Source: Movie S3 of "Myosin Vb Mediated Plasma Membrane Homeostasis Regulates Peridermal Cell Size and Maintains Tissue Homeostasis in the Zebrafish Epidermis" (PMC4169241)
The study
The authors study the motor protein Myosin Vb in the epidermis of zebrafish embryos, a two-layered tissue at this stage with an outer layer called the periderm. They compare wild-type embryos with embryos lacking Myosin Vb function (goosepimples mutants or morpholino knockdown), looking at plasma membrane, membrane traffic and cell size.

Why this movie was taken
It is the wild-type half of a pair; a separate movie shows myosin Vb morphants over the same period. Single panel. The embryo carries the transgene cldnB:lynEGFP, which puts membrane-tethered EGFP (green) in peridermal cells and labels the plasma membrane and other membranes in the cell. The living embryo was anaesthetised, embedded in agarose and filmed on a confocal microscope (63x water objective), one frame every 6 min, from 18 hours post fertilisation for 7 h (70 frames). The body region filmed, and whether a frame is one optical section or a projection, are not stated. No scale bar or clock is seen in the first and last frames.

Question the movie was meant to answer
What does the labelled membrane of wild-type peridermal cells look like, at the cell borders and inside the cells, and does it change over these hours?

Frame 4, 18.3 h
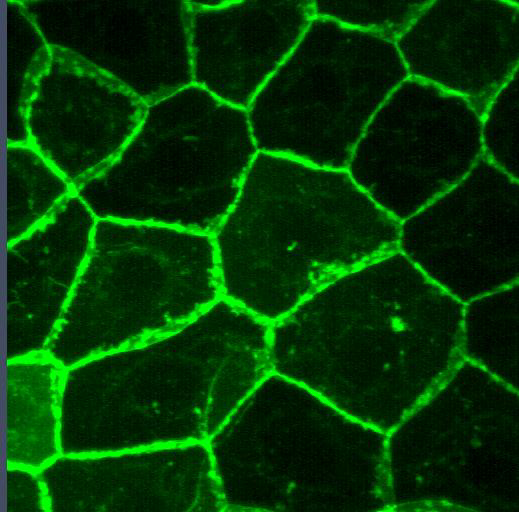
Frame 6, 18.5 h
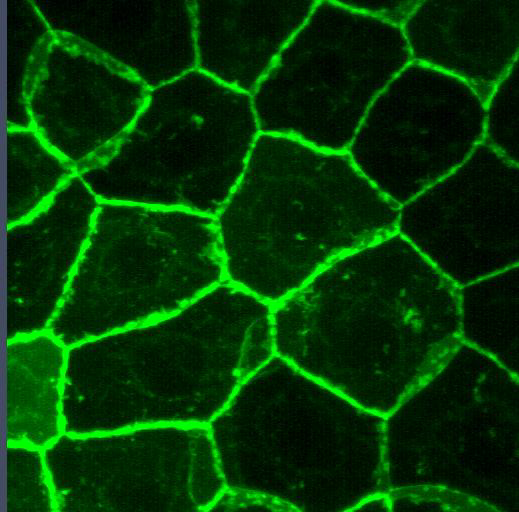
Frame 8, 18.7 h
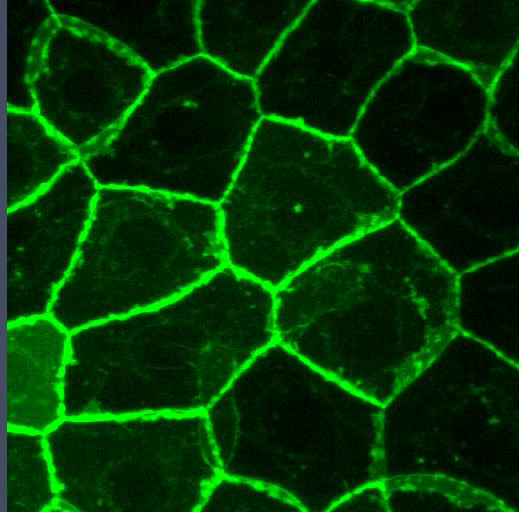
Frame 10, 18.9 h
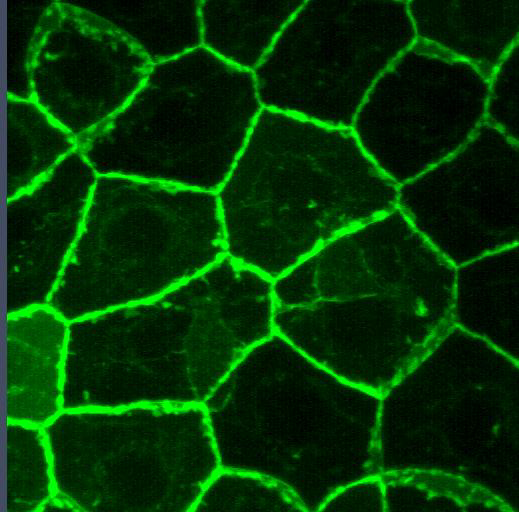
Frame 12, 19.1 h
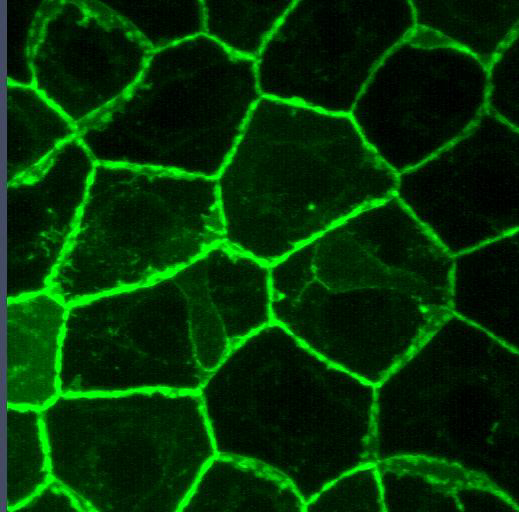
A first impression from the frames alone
Two flat motile cells appear to crawl beneath the sealed periderm, by different modes. Seen: two faint, ragged outlines change shape and appear on both sides of borders that stay unbroken, with trailing threads and changing fronts. The first visits several cells, while the second mostly probes beneath the same pair of neighbours for hours. Known: early macrophages and differentiating epidermal cells can occupy the space between epidermal layers. Inference: these are underlying cells, either two types or two states. The background describes only two layers and no wandering cells.

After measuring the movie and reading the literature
Two small cells crawl beneath fish skin surface
In one normal zebrafish embryo, two small labelled cells appear to creep below the sealed outer skin layer, first quickly and then both slowing at about the same time; they may be immature ion-transporting or other specialised skin cells, but no marker tests this.

What cannot be decided comes first. The movie has no depth series and no cell marker, so that these bodies lie below the outer skin sheet is an inference, and what they are is untested. The count is two bodies in one embryo.

What is seen is solid. Two faint, closed membrane outlines are present from first frame to last. The field slides about 190 px; after registration to the periderm the outlines still move. Each at times lies on both sides of a border. In seven of eight body-frames the extra brightness on the two sides agrees within about 21%; the eighth failed, because its reference box hit a bright structure. The border over the right-hand body had no gap in six of six frames, though it dims in places; for the left-hand body this was judged by eye. In the one host division followed, at frames 38-42, the right-hand outline persisted. Late in the movie both bend round host nuclei. Separate cells beneath the sheet is the best reading, about 90%; a broad periderm fold or a body on the outer surface is not excluded.

The first reader's second claim, two types or modes, is not supported. The outline in the lower cell in frames 1-6 becomes the right-hand body, and a follower from the bottom edge becomes the left-hand one (the link at frames 6-8 is the weakest). Tracked so, both go fast, 0.78 and 0.56 um/min, then slow, 0.16-0.29 um/min (hand-placed points, inferred scale).

Identity is a weaker inference. The claudin-promoter label favours skin-derived precursors, such as ionocyte progenitors, at about 55%. Small labelled cells near borders in Fig 4A and Fig 2A2, and bright cells at corners at 43-48 hpf, fit this. Against it, neither body shows the nuclear void seen in Fig 4A, neither surfaces, and the later cells are brighter and mostly still. Basal cells and early macrophages remain open.

The source passages cite this movie for membrane ruffles only, and the figure cited with it, Fig 4A,B, was opened. The nearest paper opened, PMC11528218, shows paired ionocyte progenitors invading neuromasts at three days with the same transgene. What would be new is crawling in ordinary skin at 18-25 hpf. No other movie clearly repeats it; absence in the morphant rests on one field. Stacks with foxi3, p63 and macrophage reporters would decide it.

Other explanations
1. Motile basal keratinocytes or other basal cells with patchy transgene expression, about 18%. For: they lie beneath the periderm and mosaic labelling would isolate them. Against: up to about 50 um of travel in 80 min relative to the sheet. No basal marker, so not excluded.
2. Primitive macrophages, about 15%. For: wandering, lamellate shape, right age (about 13 mpeg1+ cells on the yolk at 24 hpf, invading tissues afterwards). Against: a claudin-promoter label would be unexpected; no engulfed debris seen; slow. No reporter, so not excluded.
3. Basal folds or lamellae of periderm cells, about 8%. Equal brightness on two sides does not by itself exclude a broad fold, and true folds occur at the lower right border (frames 8-25). Against: the bodies detach, cross and keep one outline on two hosts.
4. Cells or debris on the outer surface, about 3%. Not excluded optically; bending round host nuclei argues against it.
5. Metaphocytes, about 1%: skin populations described from about 15 dpf.
'Two types or two modes': not supported, 0 of 2 cells shows a distinct mode over the whole track; both go fast then slow. With n = 2 a real difference cannot be excluded either.

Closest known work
Nearest: PMC11528218 (opened by passages): cldnb:lyn-EGFP time-lapse at 3 dpf; a progenitor divides and the resulting pair of ionocyte progenitors, derived from basal skin, migrates and invades a neuromast; mature skin ionocytes are not motile. Same: transgene and small motile skin cells. Differs: later stage, neuromast target, marked identity. Left as new, if the identity holds: crawling in ordinary skin at 18-25 hpf, below dividing periderm, in 2 unmarked cells.
PMC1810426 and PMC6459544 (opened by passages): early specification of ionocyte progenitors; no crawling below periderm in the returned passages.
PMC8746730 (opened by passages): ionocytes and mucous cells lie in the inner layer; no migration in the returned passages.
PMC7237208 (opened by passages): primitive macrophages and metaphocytes, the rival identities.
Peloggia 2021 was not found by search and not read.

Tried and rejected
Drift as the cause of motion: rejected after registration. Two modes: not supported after the track correction. Morphant absence as a gene effect: untestable from one field. S1 bright cells as the later form of these cells: lead only. 

Measurements against or weak: L frame 53 brightness pair failed (-42 versus 20); the other seven differ by 5-21%; the border over R dips to 57-71% of its median; border continuity was not measured for L; late R contrast is inflated by a dark host area; no random-box control; centroids were placed by hand by one observer; no nuclear void seen in the bodies. Searches for early progenitor migration found no direct precedent but cover titles and abstracts only. The macrophage search returned nothing useful.

